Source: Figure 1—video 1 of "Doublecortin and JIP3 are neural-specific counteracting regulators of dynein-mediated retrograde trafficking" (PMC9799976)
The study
The authors ask whether doublecortin (DCX), a microtubule-binding protein mutated in lissencephaly, has a functional link with the microtubule motor dynein. They film cargo and motor movement in cultured mouse neurons with and without DCX, and also use biochemistry and purified proteins.

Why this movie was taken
It is the wild-type example, to be compared with a companion movie of a Dcx-/y neuron. Dissociated cortical neurons from newborn mice were transfected on day 6 in culture with RFP-tagged dynein intermediate chain (neuron-specific isoform IC-1B), which marks dynein complexes, and imaged live on day 8 at 37°C by epifluorescence. Single greyscale panel; bright signal is taken to be DIC-RFP. The paper analysed the proximal part of axons (about 100 µm from the cell body), but nothing in the frames is labelled, and the direction of the cell body is not given. Methods state one image per 3 s; the paper gives both 180 s and 300 s as recording lengths, and many frames in the file are repeats. No scale bar or clock.

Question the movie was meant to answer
How do the labelled dynein complexes behave over time in a wild-type neuron: do they move, which way, how far and how fast?

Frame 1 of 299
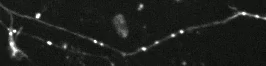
A young cortical neuron is carrying dynein along a long, thin process, presumably its axon. Dynein walks toward microtubule minus ends. In other work, axonal microtubules point their plus ends away from the cell body, so dynein hauls endosomes, signals and worn organelles homeward. Kinesins drive outward transport and also deliver dynein to the distal axon, so a labelled dynein complex moving outward may be passenger rather than driver. DCX binds the same microtubules, and the experiment asks whether it affects dynein's behaviour; this wild-type cell, with its DCX intact, provides the reference.

DIC-RFP is now distributed in two ways: a faint continuous signal fills the process, probably soluble or sparsely bound dynein, while discrete bright puncta sit along it, singly and in close pairs. Each punctum probably holds many complexes, perhaps clustered on a vesicle, though overexpressed protein could also aggregate. A fainter neighbouring neurite carries puncta too. A side branch appears to lead into a thick, dynein-rich structure with a splayed end, possibly a growth cone where dynein has accumulated. The dim oval body lying off the neurites is probably another cell or debris. One frame cannot separate moving from parked dynein, and without the cell body located, neither direction can yet be called retrograde.

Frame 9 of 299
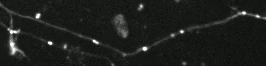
Some of the dynein puncta are travelling while others stay parked. On the main process, the punctum between the bend and the brighter pair slips toward the bend, nears a stationary punctum by frame 6 and cannot be told apart from it by frame 9. One member of the brighter pair loses about a third of its signal over these frames while the other keeps nearly all of its own, so some dynein may have left it or the cargo slipped out of focus; general bleaching cannot explain the contrast. Beyond the bend, the close pair shifts slightly the same way, toward the side branch, and the rear member closes on the front one. Shared direction suggests one motor is dominant, but whether it is dynein walking or kinesin carrying it remains open. The merged spots may be a cargo pausing at a parked vesicle or microtubule obstacle, or simply puncta too close to resolve. Each image is held for three file frames, so one file frame is about one second at the stated interval, but without a scale only relative speeds can be given.

The thick structure is remodelling: its finger-like protrusions bend and change length, and a punctum at its neck shifts toward the main process. This supports the growth-cone guess without proving it.

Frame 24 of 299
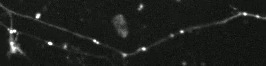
The dynein-bearing cargo that reached the parked punctum near the bend now moves on, so that meeting looks like a pause or close pass rather than a lasting fusion. A fainter signal stretches from the parked punctum toward the bend by frame 14, lies between the two at frame 17, and the bend is brighter from frame 19, where the cargo appears to stall. The parked punctum barely moves, so the two probably differ in motor engagement or anchoring rather than sharing one blocked track. A bend might hold cargo where microtubules end or cross, but that is a guess. The close pair on the side-branch side of the bend resolves into two spots again by frame 14, so its apparent merging was proximity.

The presumed growth cone keeps remodelling: a protrusion at its neck swings down into a thin strand, a small bead shifts along it toward the splayed end, and the base spreads. Actin probably drives these shape changes, with dynein signal outlining them.

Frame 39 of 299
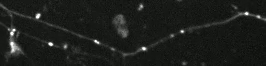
The dynein-bearing cargo that stalled at the bend has resumed its run in the same direction as before, toward the close pair and the side branch. Its signal stretches out of the bend at frame 27, forms a separate faint spot beyond it by frame 31, then advances more slowly through frame 39, while the bend dims. The bend was therefore a pause rather than an endpoint: the cargo probably slowed at an obstacle or switched between microtubules. Keeping one direction across stops suggests the same motor type re-engages, though not which one. The punctum at the far end of the process creeps slightly the opposite way, which could be slow transport or shifting of the neurite; most others stay parked.

In the presumed growth cone, the two bright puncta at the neck separate, one descending toward the splayed end. That end spreads a faint veil between its protrusions, as an actin-driven lamella might, while the side strand fades at its lower end.

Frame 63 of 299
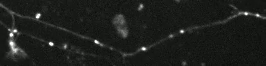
The mobile dynein-bearing cargo finishes its run from the bend and reaches the close pair, leaving some dynein behind. It advances in the same direction by frame 43, pauses again from about frame 45 to 50, then steps to the pair's rear by frame 51 and lingers there as a dim tail through frame 63. Since the bend it has stopped twice in the open shaft before parking at the pair, so transport here looks like runs broken by stalls. Crowded microtubules or a stationary organelle may slow it, though attachment to the pair can't be excluded. As the cargo steps off at frame 51, a fainter spot stays at the pause site and then creeps slowly toward the bend through frame 63. The cargo probably shed part of its dynein, or two cargoes travelled together and parted. The bright puncta remain essentially parked, so much of the visible dynein is not being carried far.

In the presumed growth cone, the dense core swings from upright to oblique and then bends sideways, while the veil keeps changing shape around it. Microtubules splaying and bending into an actin-rich periphery could do this. The dynein label shows neither filament directly.

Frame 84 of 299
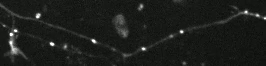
Dynein puncta that looked parked are starting to move, so parking here is a state that can end. The small punctum beside the growth cone's neck holds its place through frame 81, and by frame 84 its spot is empty while a similar one lies farther out along the thin neighbouring neurite. This is most simply an abrupt departure, as if a motor engaged or a tether let go. The close pair, joined by the arriving cargo's tail, draws into one compact spot and from about frame 77 creeps toward the side branch. It may be dragged by few or opposing motors. The fainter spot left behind by that cargo does not follow but keeps creeping the other way, toward the bend, so neighbouring dynein on one shaft can move in opposite directions. A new punctum shows at the far edge of the main process by frame 84, too close to the edge to tell which way it is travelling.

In the presumed growth cone, the veil on one side gathers into a straight spike, perhaps as actin or microtubules bundle, while another veil persists opposite.

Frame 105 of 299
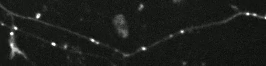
The dynein population is now moving in both directions along the main process. The compact spot formed where the close pair met the arriving cargo first drifts slightly back toward the bend, then splits by frame 105: a brighter punctum heads toward the side branch, while a dimmer one trails on the bend side. That favours loosely associated cargoes over a permanent merger. The faint punctum behind them also creeps toward the bend. At the far end, one punctum steps toward the bend after frame 98 while its neighbour inches the opposite way, so no single direction holds for the whole process. The punctum at the edge fades from view and returns by frame 105 without moving inward, so it gives no direction. Opposing dynein and kinesin could explain the two-way movement, though neurite shifts may contribute to the slowest drifts.

At the presumed growth cone, one neck punctum moves away from the splayed end while the core punctum descends toward it. The opposite veil thins and the cone gathers into a fork, probably through actin reorganisation.

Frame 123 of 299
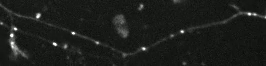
The brighter dynein punctum now runs clear of its former partner, and the separation is entirely its own doing: it moves toward the side branch while the dimmer punctum stays put. The run is uneven: a short step by frame 108, near-standstill through frame 114, its longest jump by frame 117, then slowing through frame 123. A motor team that engages, stalls and re-engages on the microtubules could produce this, as could opposing motors in intermittent balance. Since the partner shares this stretch yet does not follow, neurite drift cannot explain the run; the motor or tether state of each cargo probably matters. The motor remains unidentified. Puncta beyond the bend hold still, while at the far end the inner punctum creeps a little farther from the bend, toward its neighbour, which keeps its place.

In the presumed growth cone, the neck punctum descends toward the core punctum, which shifts slightly up to meet it. One arm of the fork relaxes into a diffuse veil, probably actin-driven spreading.

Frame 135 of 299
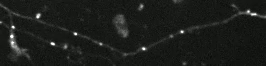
A dynein cargo now enters from the far end of the main process and travels toward the bend. The edge punctum draws out by frame 129, waits, then leaves the edge by about frame 133 and meets the punctum ahead by frame 135 as one elongated signal. Its quick step contrasts with the parked puncta beyond the bend, so it is probably motor-driven; contact alone doesn't show fusion. The leading punctum separates and ends up beside the shaft, perhaps in a small bulge or protrusion.

The earlier runner reverses and creeps toward the bend, as does its former partner. Opposing motors could do this, but their shared direction makes neurite stretching or sliding possible too. Likewise, puncta on the thin neighbouring neurite shift the opposite way while its dim neighbour stays, so transport or local pulling remains open.

The presumed growth cone spreads its arm into several points, consistent with renewed actin-driven protrusion.

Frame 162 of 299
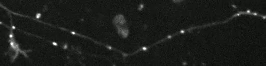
A dynein cargo breaks out of the cluster at the far end of the main process and resumes travel toward the bend. The joined signal stays together through frame 149, with its shape fluctuating. By frame 153 one punctum has passed the parked one beside the shaft, and it keeps advancing through frame 162 while another stays behind. The contact was therefore a pause, not lasting fusion, though the spot that leaves could be either the new arrival or the resident. Another punctum appears at the edge by frame 153 and lingers.

Beyond the bend, the runner's dimmer former partner jumps toward the bend between frames 139 and 144, then nearly stalls, while the brighter one edges toward the side branch. Their opposite movements weaken the earlier idea of shared neurite sliding and favour separate motor activity on each cargo. Most other puncta remain parked.

The presumed growth cone first keeps a broad veil, then sharpens into forked spikes by frame 162, probably as actin bundles.

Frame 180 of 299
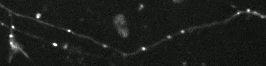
A third, fainter dynein cargo crosses the stretch between the two former partners. It emerges on the side-branch side of the dimmer one by frame 165 and advances toward the brighter one in near-even steps through frame 177. This is the steadiest run so far, probably one cargo whose motors stay engaged while its neighbours sit still, so the stretch itself does not block transport. It may have left the dimmer punctum or passed it from the bend.

After frame 174 both partners, parked until then, move together toward the side branch by similar distances, mostly by frame 180, while the puncta beyond the bend hold. That shared step revives local shaft sliding or stretching, which the last note played down; simultaneous motor re-engagement also remains possible. The far-end cargo that broke out now stalls.

In the presumed growth cone, the twig on one arm swings upward and is gone by frame 171, while the arm straightens into a longer spike. Filopodial retraction and actin bundling would fit.

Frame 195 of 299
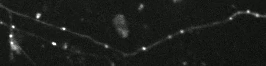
A dynein cargo at the far end changes its mind: the one that broke out and stalled first slips slightly away from the bend until about frame 187, then turns and runs toward it, with larger steps through frame 195. A brief backward drift before a run fits opposing motors on one cargo, one set finally winning, though neither set can be named.

Nearer the side branch, the brighter former partner leaps toward the branch by frame 183, then parks, while the dimmer one creeps toward the bend. Their renewed divergence weakens the shared shaft slide raised last time. A faint punctum, perhaps the third cargo, is left behind by the leap. It disappears by frame 193, and a shoulder shows ahead of the parked partner by frame 195, so it may have passed it.

The presumed growth cone loses its thick arm, and a slender strand reaches farther, probably as the lamella retracts around a filopodium.

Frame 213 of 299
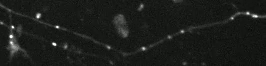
Dynein cargo at the far end reverses again: the one that had run toward the bend slows and dims by frames 201 to 204, then turns and travels back past its frame-195 position by frame 213. The edge punctum does the opposite, easing away from the bend until frame 204, then advancing as two close spots by frame 210. The parked punctum between them holds, so shaft sliding cannot readily explain these turns. Opposing motors on each cargo fit better, and the last note's "finally winning" was premature.

The former partners diverge further: the brighter steps toward the side branch, pauses at frame 204 and resumes, while the dimmer creeps toward the bend, then parks. A faint spot, probably the third cargo, appears ahead of the brighter partner by frame 201 and runs without stopping past the bright body to the branch point by frame 213, supporting the idea that it had passed. Its steps are about twice those of the third cargo's earlier run, so if it is the same cargo, its motors now meet less resistance.

The presumed growth cone loses its slender strand as a shorter, broader arm and a new veil beside the neck spread, probably through actin-driven remodelling.

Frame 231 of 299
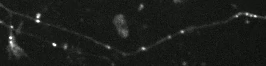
The brighter former partner makes its longest dynein run yet, after a clear pause. It sits parked through frame 219, then advances toward the side branch in three near-equal steps by frames 222, 225 and 228, and halts there by frame 231. Its motors probably stayed engaged throughout, unlike in its earlier stuttering, while the dimmer partner and the puncta around the bend held still, so shaft movement cannot explain the run. It stops opposite the bright body beside the shaft. A local contact or obstacle might hold cargo there, but coincidence is possible, since the faint cargo passed the body without stopping; that one now crosses the side-branch junction and leaves along the main process by frame 222.

Beyond the bend, a very faint spot beside the parked punctum moves the opposite way, and by frame 231 it lies partway to the next punctum. At the far end, the reversing cargo keeps backing away from the bend, slowing after frame 222 as it nears the others. Transport therefore still runs both ways along one process, and neither motor can be assigned.

In the presumed growth cone, the arm retracts into a compact lobe and the two lower puncta draw closer, while the veil beside the neck sharpens into a twig, probably through actin remodelling.

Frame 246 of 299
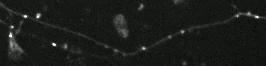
The brighter dynein cargo breaks away from the bright body beside the shaft, so that stop was another pause and any local tether was reversible. It stays put through frame 233, steps off by frame 236, makes its largest jump toward the side branch by frame 239, then nearly stalls through frame 246. The body stays behind, so the cargo moved independently. It halts close to the thin twig's tip, though no contact is resolved.

The dimmer former partner stretches toward the bend and by frame 246 becomes two faint spots, one clearly nearer the bend. It probably contained at least two cargoes, or divided. At the far end, an inner punctum closes on the edge punctum, making one brighter signal by frame 241; earlier separations caution against calling this fusion.

In the presumed growth cone, the lower core punctum rises to join the upper by frame 243, and their signal extends toward the neck by frame 246, consistent with motor-driven transport out of the cone. The splayed end also narrows, probably through actin remodelling.

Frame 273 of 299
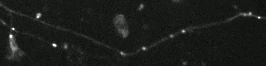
The brighter dynein cargo resumes its journey and passes the side-branch junction rather than turning toward the presumed growth cone. It creeps through frame 251, then runs in successive steps to the junction by about frame 258, slows a little there without stopping, reaches the edge by frame 264 and is gone by frame 267. The junction therefore did not halt it, and its motors probably stayed on microtubules of the main process. The twig still stands beside the shaft at frame 255 and shrinks to a remnant by frame 261, probably by filopodial retraction.

Beyond the bend, the faint outward-moving spot probably joins the next punctum by frame 255, and that punctum then creeps farther from the bend. The dimmer partner's leading spot creeps to the bend while the trailing one fades. At the far end, the inner punctum is parked through frame 259, then moves away from the bend into the cluster, so traffic remains bidirectional without revealing either motor. A faint punctum enters the neighbouring neurite and stalls.

In the presumed growth cone, the core signal's extension toward the neck vanishes by frame 255, weakening my suggestion of export. Its upper part narrows while the end stays splayed, probably through cytoskeletal remodelling.

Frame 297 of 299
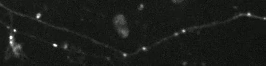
The dynein cargoes that move in these last frames mostly travel away from the side branch, opposite to the long-running partner that has just left. At the far end, the inner punctum joins its neighbour as one signal by frame 281, while the edge punctum steps outward between frames 281 and 289 and halts. Beyond the bend, a punctum parked through frame 289 closes on its bright, stationary neighbour by frame 297; that contrast favours motor-driven movement. The spot at the bend also steps that way by frame 285, but the bend sharpens too, so neurite shifting could contribute. A faint punctum enters the thin neighbouring neurite by frame 289 and heads toward the side branch.

In the presumed growth cone, the neck punctum stretches, rounds up, then separates into two by frame 293, so the earlier joining was probably proximity. An arm extends, then retracts into a curled lobe, probably through actin remodelling.

This wild-type record shows intermittent, reversible, bidirectional dynein traffic with much parked; retrograde direction and motor identity remain unresolved.

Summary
Dynein walks on microtubules toward their minus ends and, with opposing kinesins, carries cargo along neurites. In this wild-type neuron, DIC-RFP puncta probably mark cargo-bound clusters of dynein, and they move in runs broken by stalls. Each image is held for three file frames, so the 100 images at the stated 3 s span about 300 s and one file frame is about one second. By frame 63, one cargo had passed a parked punctum, paused at the bend, left a faint spot behind and reached the close pair. That group then separated (frame 105). The brighter punctum travelled unevenly toward the side branch (frames 105–264), passed the junction and left the field, while its dimmer partner crept back and was probably the source of the spot at the bend in frame 297. A faint cargo ran the same way and left earlier (frames 201–222). At the far end, a cargo left a cluster (frame 153), ran toward the bend, then reversed (frames 204–231). The punctum just beyond the bend stayed parked throughout. Meanwhile the presumed growth cone kept remodelling, probably through actin and microtubule rearrangement.

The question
The movie answers this partly. Dynein puncta clearly move: neighbouring puncta behave differently at the same time, which shaft drift cannot explain (frames 105–123, 219–231). Movement is bidirectional, with pauses and reversals (frames 187–213), while many puncta barely move. The longest and fastest runs nearly all head toward the side branch; movement the other way is mostly slower or shorter. The longest journey, from near the close pair to the side-branch edge, covers about a third of the visible process in roughly 160 s, most of it spent stalled. Absolute distance and speed cannot be given without a scale. Retrograde and anterograde cannot be assigned because the cell body is not located, and no frame shows whether dynein is driving or being carried. In the companion Dcx-/y example, some puncta cross more of their field in longer, less interrupted runs, but one neuron each, without scale, cannot establish an effect of DCX.

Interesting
1. A far-end cargo drifts back, runs toward the bend, then reverses (frames 180–231) while a neighbour stays parked. Opposing dynein and kinesin could share one cargo; in purified vesicles, the two together are enough for runs, pauses and reversals (PMC10662051). The reversal is fairly certain, the mechanism is not. Two-colour imaging with kinesin and acute dynein inhibition would test it.

2. Different cargoes stop at the same places: the bend (frames 18–27 and 285–297), the stretch where the dimmer partner parks (a first cargo at frames 45–50, the partner at 147–176 and 204–240), and the runner's long stop (frames 123–176), where a faint spot then sits (frames 180–191). The junction, by contrast, is crossed without a stop. Local microtubule ends or anchored organelles may hold cargo. With so few events, confidence is low. Mapping pauses against labelled microtubules, EB3 and organelles in many neurons would test it.

3. A twig at the far end is joined to the shaft by a thin link early on (frames 1–135), faint by frame 213 and reduced to an isolated spot at frame 297. This could be retraction of a filopodium or young branch. Confidence is moderate, since bleaching or focus could hide a thin link. A membrane marker with an actin or microtubule label would show whether it retracts and whether dynein contributes.

